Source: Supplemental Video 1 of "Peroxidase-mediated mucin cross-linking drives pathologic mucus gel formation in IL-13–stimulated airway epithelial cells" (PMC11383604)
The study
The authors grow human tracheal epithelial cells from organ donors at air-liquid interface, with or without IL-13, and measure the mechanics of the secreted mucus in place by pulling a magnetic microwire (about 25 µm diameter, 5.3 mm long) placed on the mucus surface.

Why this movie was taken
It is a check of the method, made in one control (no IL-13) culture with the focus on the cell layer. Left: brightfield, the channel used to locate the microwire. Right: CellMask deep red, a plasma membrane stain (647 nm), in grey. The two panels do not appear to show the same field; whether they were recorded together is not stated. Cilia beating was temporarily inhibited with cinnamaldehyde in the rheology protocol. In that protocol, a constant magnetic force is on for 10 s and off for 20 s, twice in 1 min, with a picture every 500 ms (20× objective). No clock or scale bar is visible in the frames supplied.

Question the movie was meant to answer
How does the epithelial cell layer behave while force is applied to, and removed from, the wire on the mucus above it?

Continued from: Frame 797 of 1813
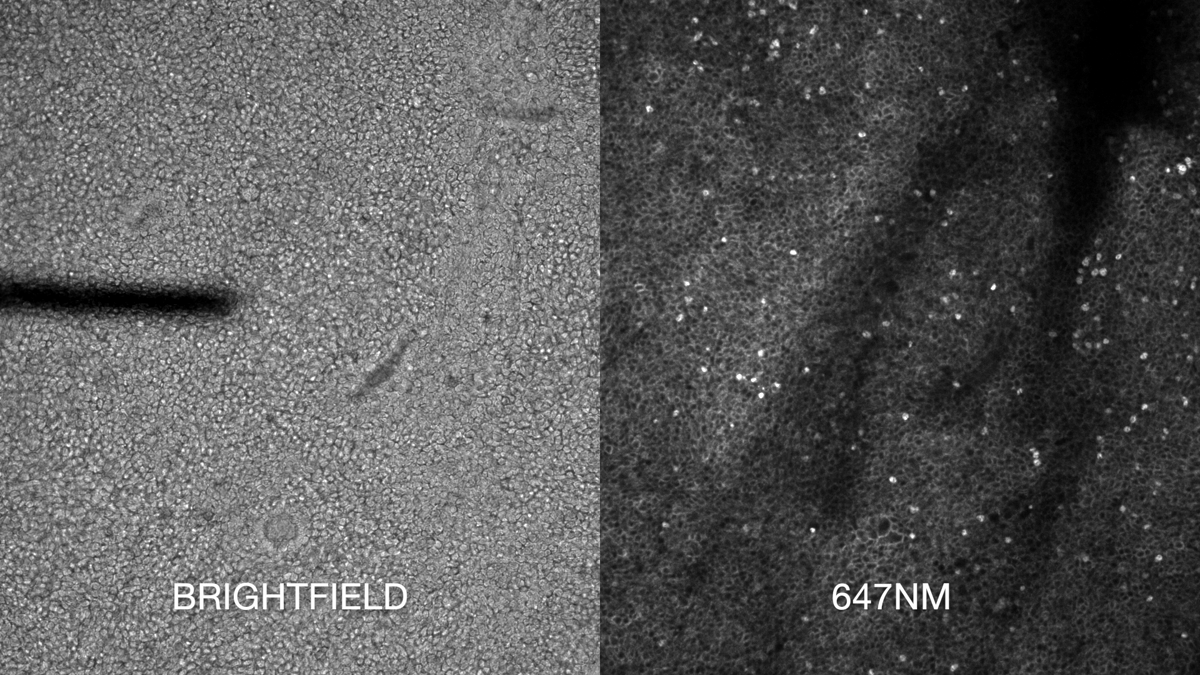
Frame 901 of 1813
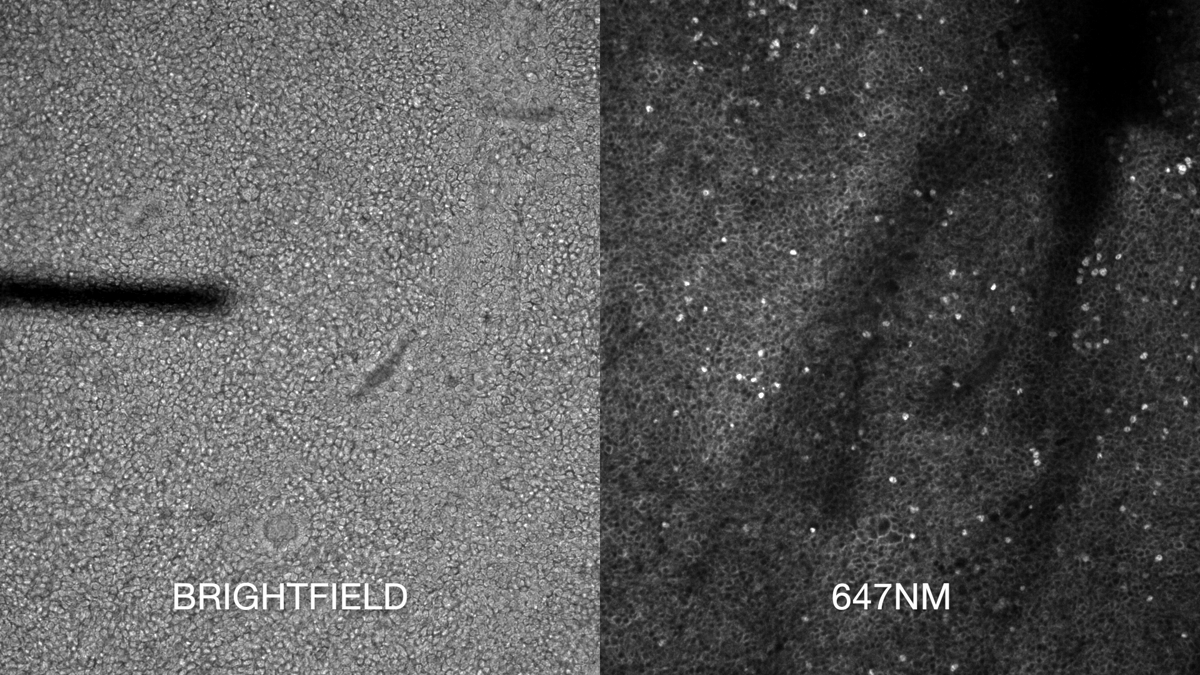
The mucus gel is still creeping back toward its unloaded shape. The wire retreats by about 5.5 µm over 3.5 s, a little under 5 µm along its axis and nearly 3 µm sideways. It covered about 2.6 µm in the previous half second, so the mean speed has fallen about three-fold, and recovery slows much as creep slowed under load. The tip now lies about 3 µm from its starting place.

Return over seconds is too long for the tail of a fast recoil or a magnet ramping down, which weakens those readings. The gel probably stored part of its slow strain: stretched mucins pull back while entanglements rearrange and fluid re-enters the mesh, delaying them. The faint shading over still cells away from the wire fades in step, so the surrounding mucus is probably recovering too. Surface tension on the wire could still contribute, and any unrecovered strain can be judged only once the wire stops.

The epithelium shows no matching slow relaxation. Cell outlines beside the retreating tip and the CellMask-stained membranes keep their positions, so the delayed recovery also lies above the focused cells, as expected if the tissue was never appreciably strained.

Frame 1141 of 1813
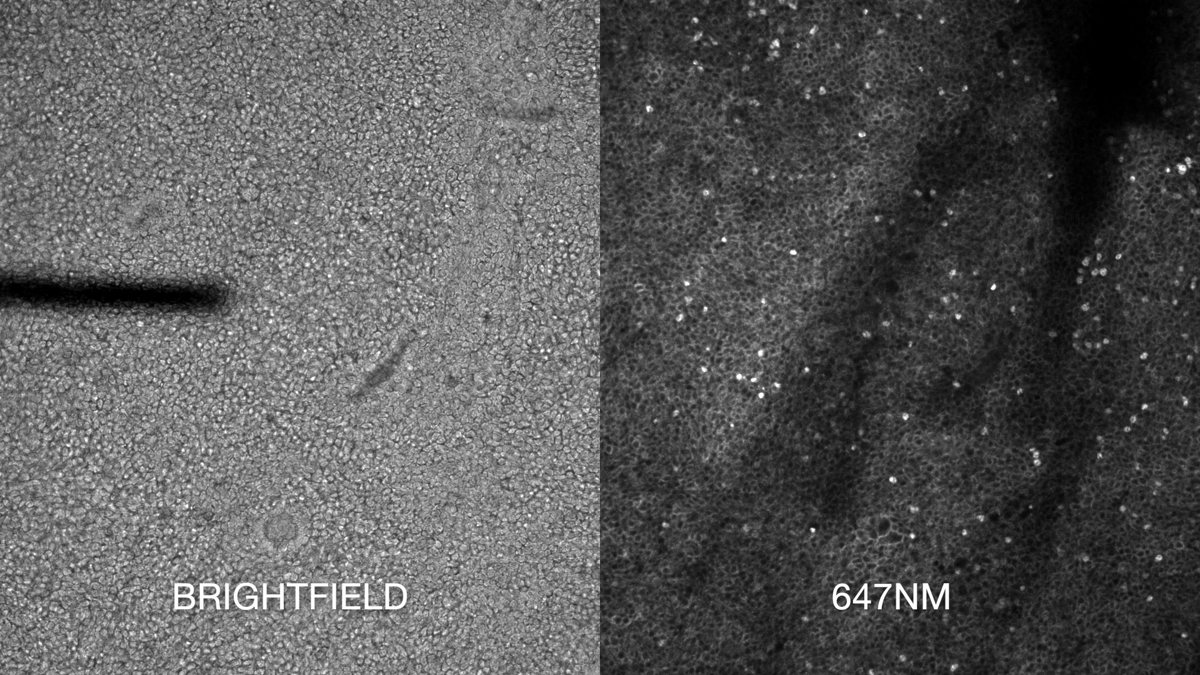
The mucus gel has almost finished recovering, though it is still creeping back. The wire tip retreats only about 1.4 µm in 8 s, or about 0.2 µm per second, after about 1.6 µm per second in the 3.5 s before. With the magnet probably still off, the elastic pull of the mucin network has largely run down, while slow rearrangement and fluid return continue.

The wire now lies within about 2 µm of its starting place after a stretch of about 36 µm, so roughly 95% of the displacement has been returned. Most of the strain, including the slowly crept part, was therefore recoverable. Whether the remainder is permanent cannot be judged while the wire is still moving back. The absence of drift away from the starting place also fits cilia being inhibited.

The epithelium shows no delayed shift: cell outlines, the distant round landmark and the CellMask-stained membranes keep their positions. A second pulse would test whether the response repeats.

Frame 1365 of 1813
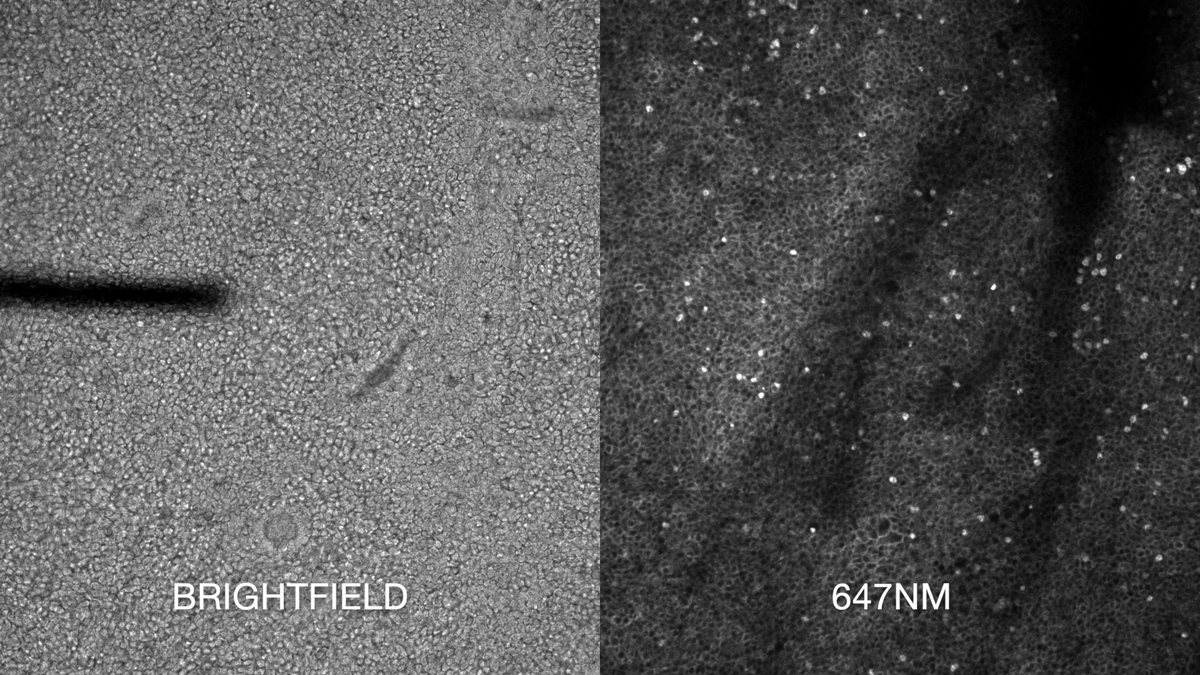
The mucus gel is close to rest but has not quite stopped recovering: the wire tip slips back about another 0.6 µm over 7.5 s, less than half the retreat of the previous 8 s. It now lies about 1 µm from its starting place, so some 97% of the 36 µm stretch has been returned. The slow return probably reflects late rearrangement of the mucin network. Because it is still under way, the small shortfall could be unfinished recovery as well as flow, slip or a wire held by friction.

Continued movement toward the starting position, without any steady drift in another direction, argues against residual ciliary transport or a slow slide of the mucus, either of which should have carried the wire along.

The epithelium is still. Brightfield outlines and CellMask-stained membranes, including the wider cells and the brightly stained ones, keep their positions, so the unloaded sheet shows no visible drift or rearrangement. If the 20 s off period holds, the next pulse is due almost immediately and will start from a nearly settled gel, making it a fair test of repeatability.

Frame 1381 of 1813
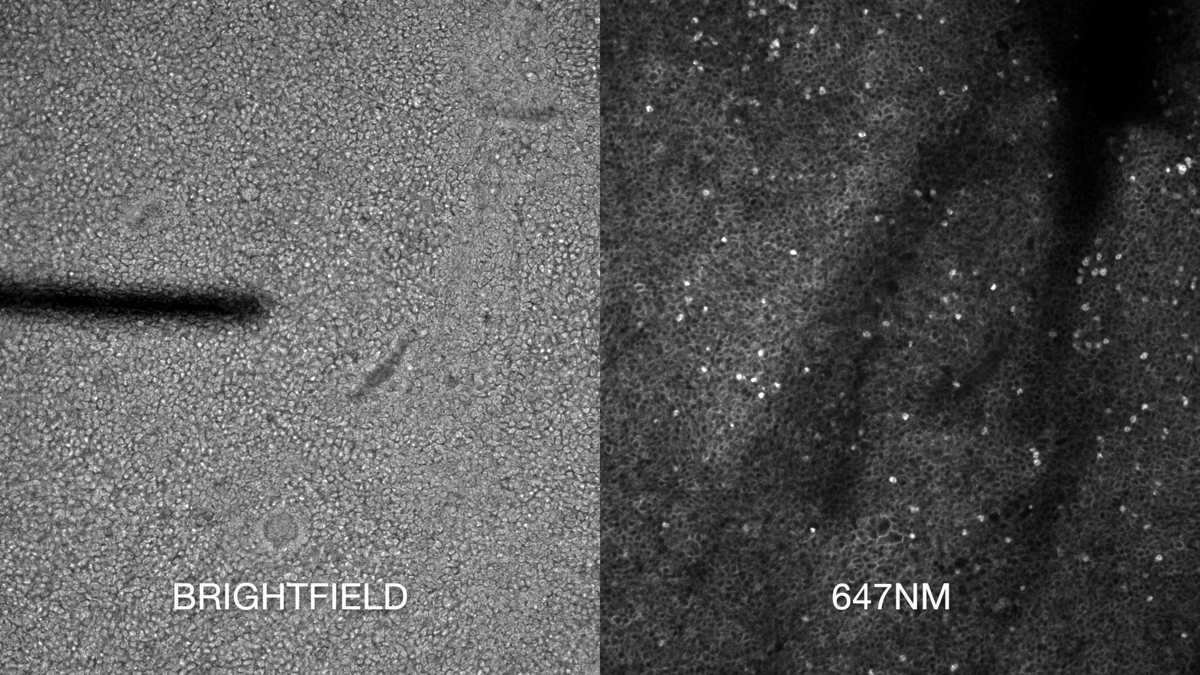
The mucus gel is being stretched a second time, almost certainly because the magnet has switched back on. The wire jumps about 29 µm tip-first with a sideways shift of about 7 µm, slightly more than its own width and in the same direction as before. About 900 frames separate the two onsets, or 30 s, matching the 10 s on, 20 s off cycle.

The step is within about 5% of the first, so the first pulse probably did not tear or markedly soften the mucin network, or leave the wire more firmly stuck. Mucin entanglements and cross-links seem to have returned to nearly the same load-bearing state. This interval may include some early creep, so small changes in stiffness could be hidden.

The epithelium again stays behind: cells around the tip and the distant round landmark hold their places as the wire passes over new neighbours, and CellMask-stained membranes, including those under the wire, are unchanged. The separation of gel and tissue movement is therefore repeatable so far.

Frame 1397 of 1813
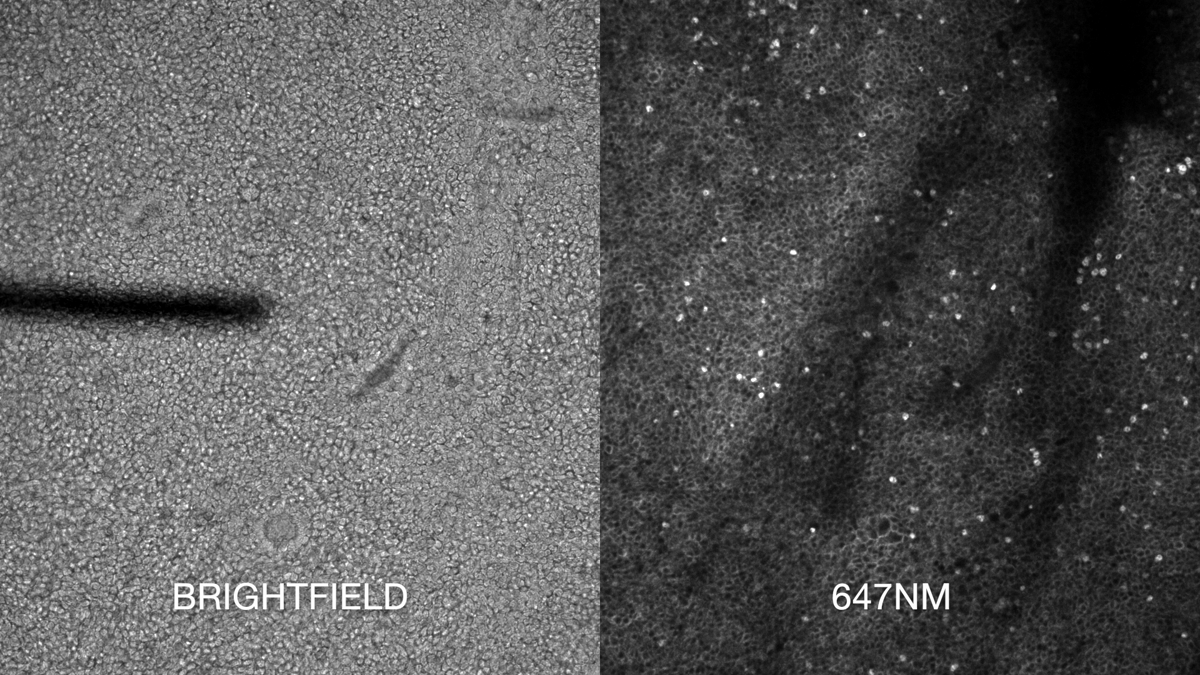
The mucus gel has passed from its second fast stretch into slow creep. The wire advances only about 2.3 µm further, nearly as far sideways as tip-first, over about 0.5 s, after jumping by about its own width just before. The first pulse showed the same sequence and almost the same distance, so the gel again appears to respond in two stages: mucin strands take up load almost at once, then entanglements probably rearrange and fluid drags through the mesh.

The similar early creep suggests that the first pulse did not greatly change this slower behaviour, though about one picture per interval is too coarse to compare rates closely. A magnet still ramping up could also contribute.

The epithelium again does not follow: cell outlines along the wire, the distant round landmark and the CellMask-stained membranes hold their places. Near-arrest later in this pulse would extend the match to sustained load.

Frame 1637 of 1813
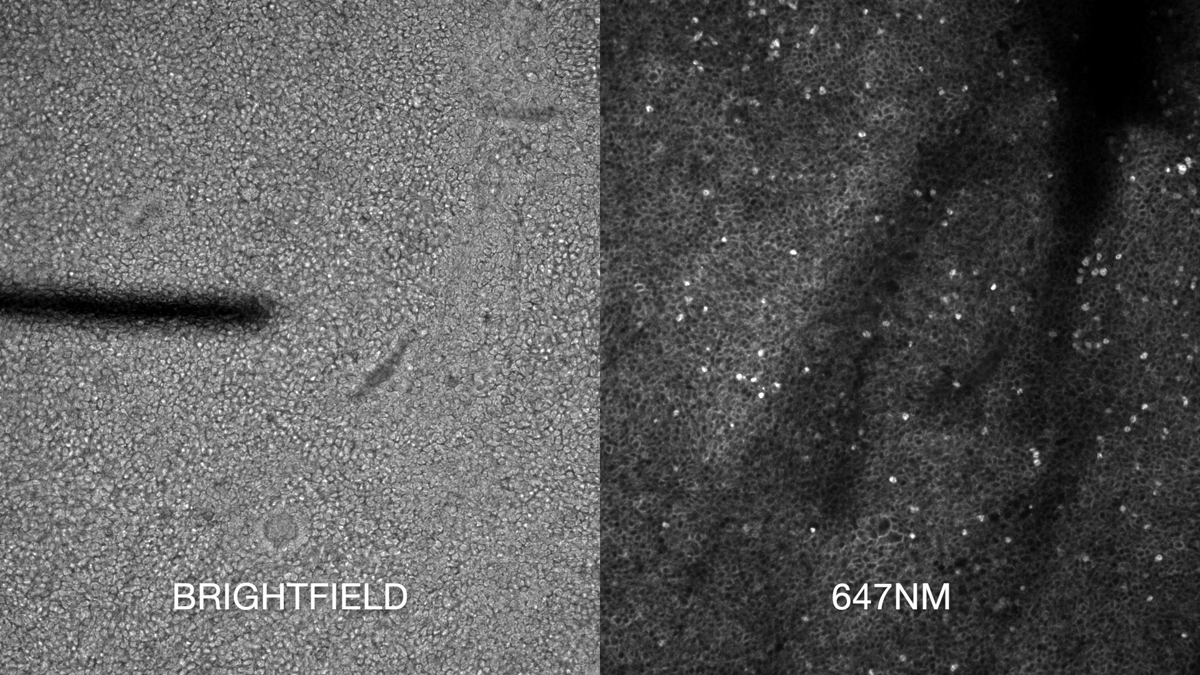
The mucus gel is nearing the end of its second stretch and still holding the pull. The wire creeps only about 4 µm further over 8 s, roughly 3 µm tip-first and 2.5 µm sideways, after 2.3 µm in the half second before. There is no backward movement, so the magnet is probably still on, with release due about a second later.

Strong slowing under sustained load also occurred in the first pulse, so the slow response appears to repeat as well as the fast step, and the total stretch again reaches about 36 µm. The mucin network again seems to behave mainly as a soft solid on this timescale: entangled strands probably balance most of the force while small rearrangements and fluid drag add a little strain. Slow slip of the wire cannot be excluded.

The epithelium shows no accumulated yielding under this second load: cell outlines beside the wire, the distant round landmark and the CellMask-stained membranes keep their positions. Recoil on release would show whether this strain is again stored elastically.

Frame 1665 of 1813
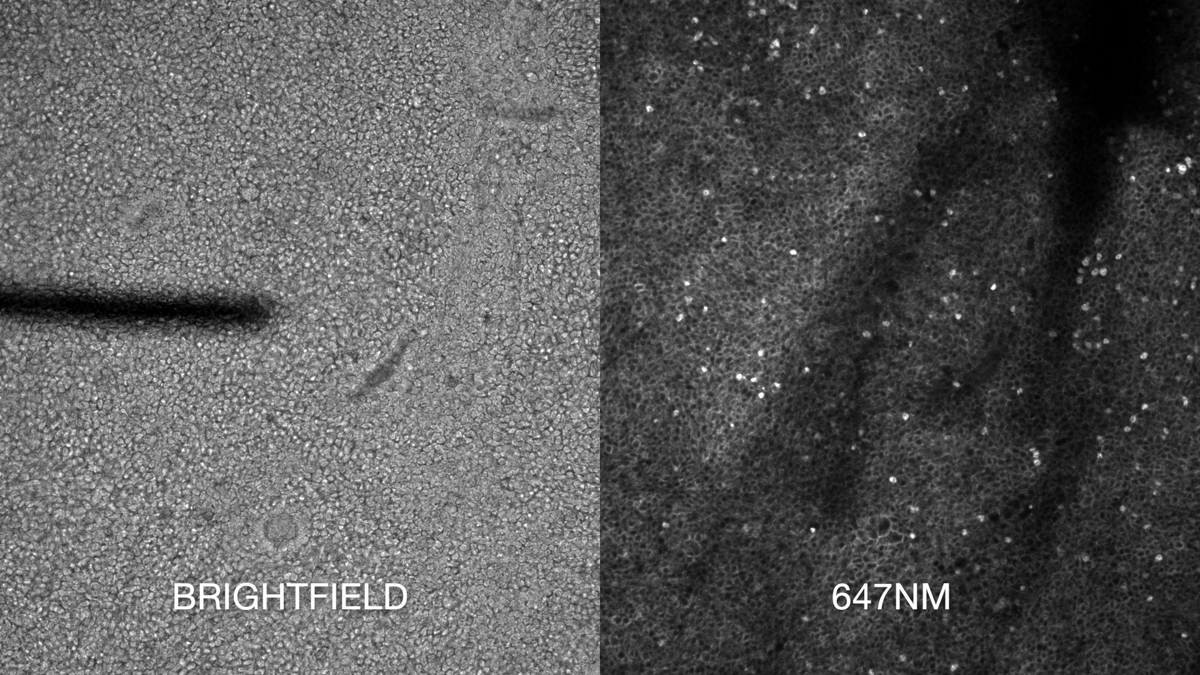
The mucus gel is still holding the second pull, with almost no creep and no recoil. The wire tip advances only about 0.2 µm in about 1 s, after about 4 µm over the previous 8 s. The magnet is therefore probably still on: the first pulse lasted about 300 frames, so a matching second release should come at about this point or just after it. Entangled mucins probably balance almost the whole force now, as at the end of the first pulse. The trace of forward movement fits late creep better than a wire that has snagged, though two or so pictures make this a weak distinction.

The epithelium shows no late yielding after nearly 10 s of renewed load. Brightfield cell outlines keep their places, and CellMask-stained membranes, the wider cells and the brightly stained cells stay in register. The coming release will test whether the second stretch is as recoverable as the first.

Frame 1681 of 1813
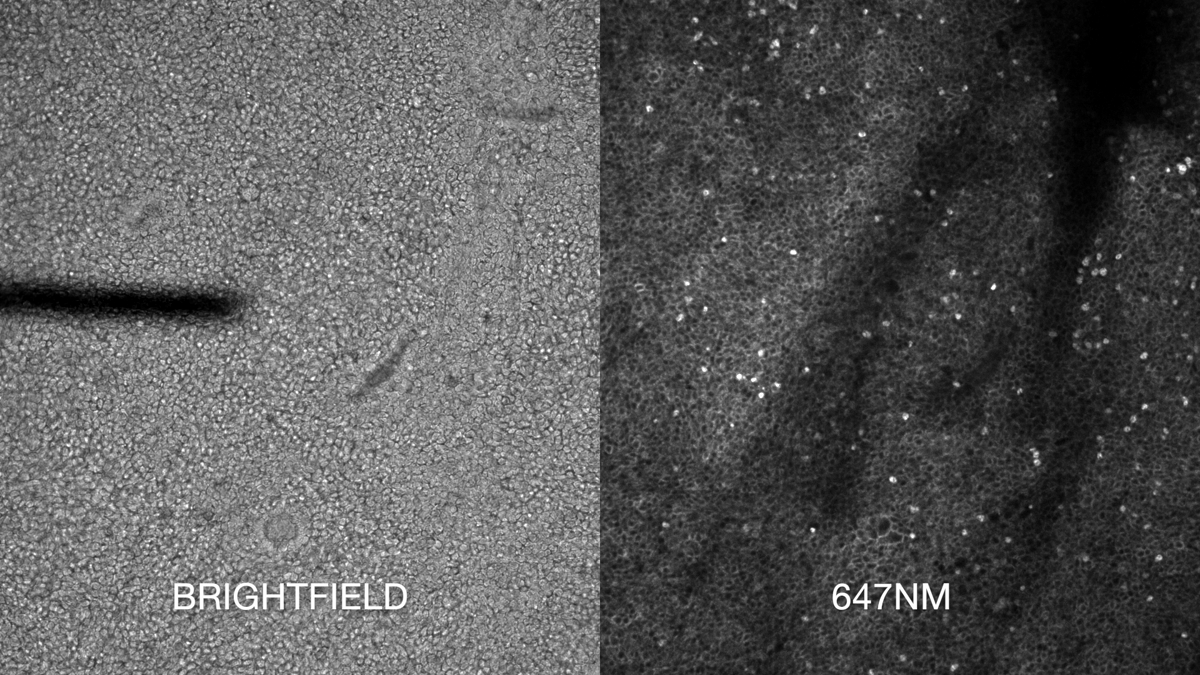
The mucus gel is recoiling elastically a second time, almost certainly because the magnet has switched off. The wire springs back along its axis by about its own width, with a smaller sideways return, within about 0.5 s if playback is real time. Release comes about 300 frames after the second onset and 900 after the first release, matching the 10 s on, 20 s off cycle.

The recoil is close in size to the first, so the mucin network probably stored and returned most of the fast strain again, with no obvious damage from the earlier pull. It also argues against the wire having slid and stuck during the hold, though surface tension could still help pull it back.

The epithelium does not recoil with it. Cells uncovered by the retreating tip show intact, tightly packed outlines, neighbouring cells keep their places, and CellMask-stained membranes are unchanged. Across two loadings and two releases, the visible movement has stayed above the focused cell layer.

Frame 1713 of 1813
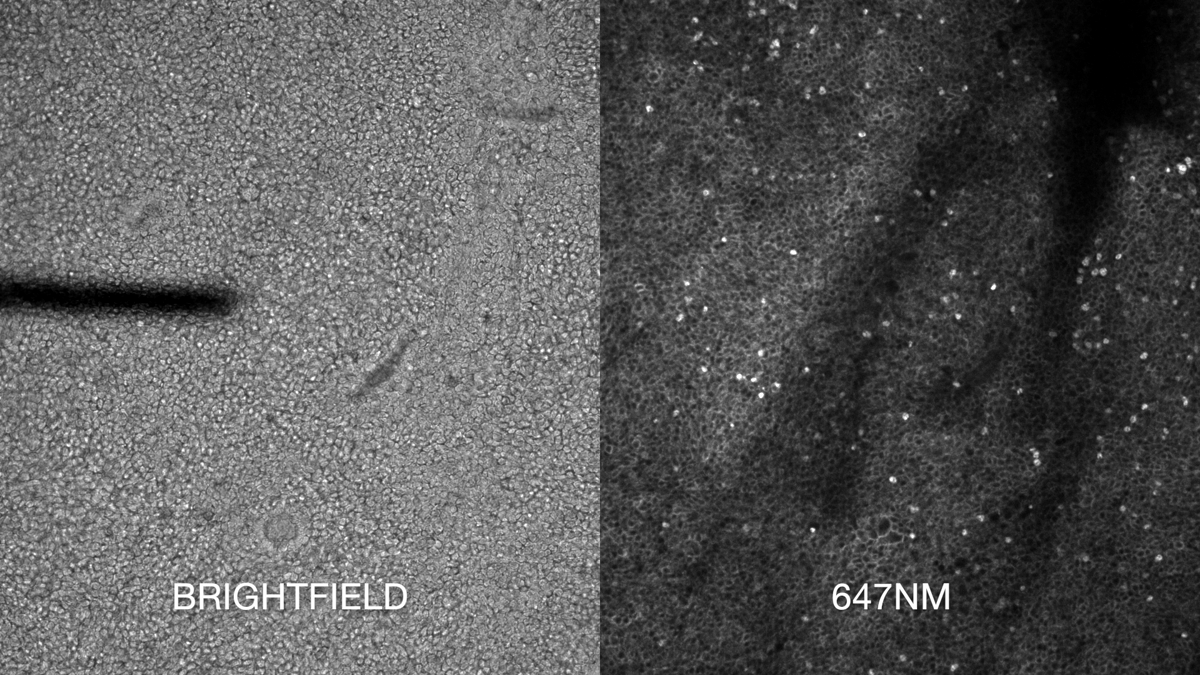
The mucus gel has passed from its second fast recoil into slow recovery. The wire slides back about 5 µm, roughly 4 µm along its axis and 3 µm sideways, over about 1 s, and about 3 µm of that comes in the first half. The same fast-then-slow return followed the first release, so delayed recovery now appears to repeat as well. With the magnet probably off, stretched mucins likely keep pulling the wire back while entanglements rearrange and fluid drag slows them. With only two or so pictures here, the tail of the fast recoil could contribute, as could surface tension.

The epithelium shows no matching relaxation: cell outlines along the retreating wire, the distant round landmark and the CellMask-stained membranes keep their positions and neighbours. Only about 3 s of movie remain, much less than the first recovery was followed, so any small permanent strain from this second pull may stay unresolved.

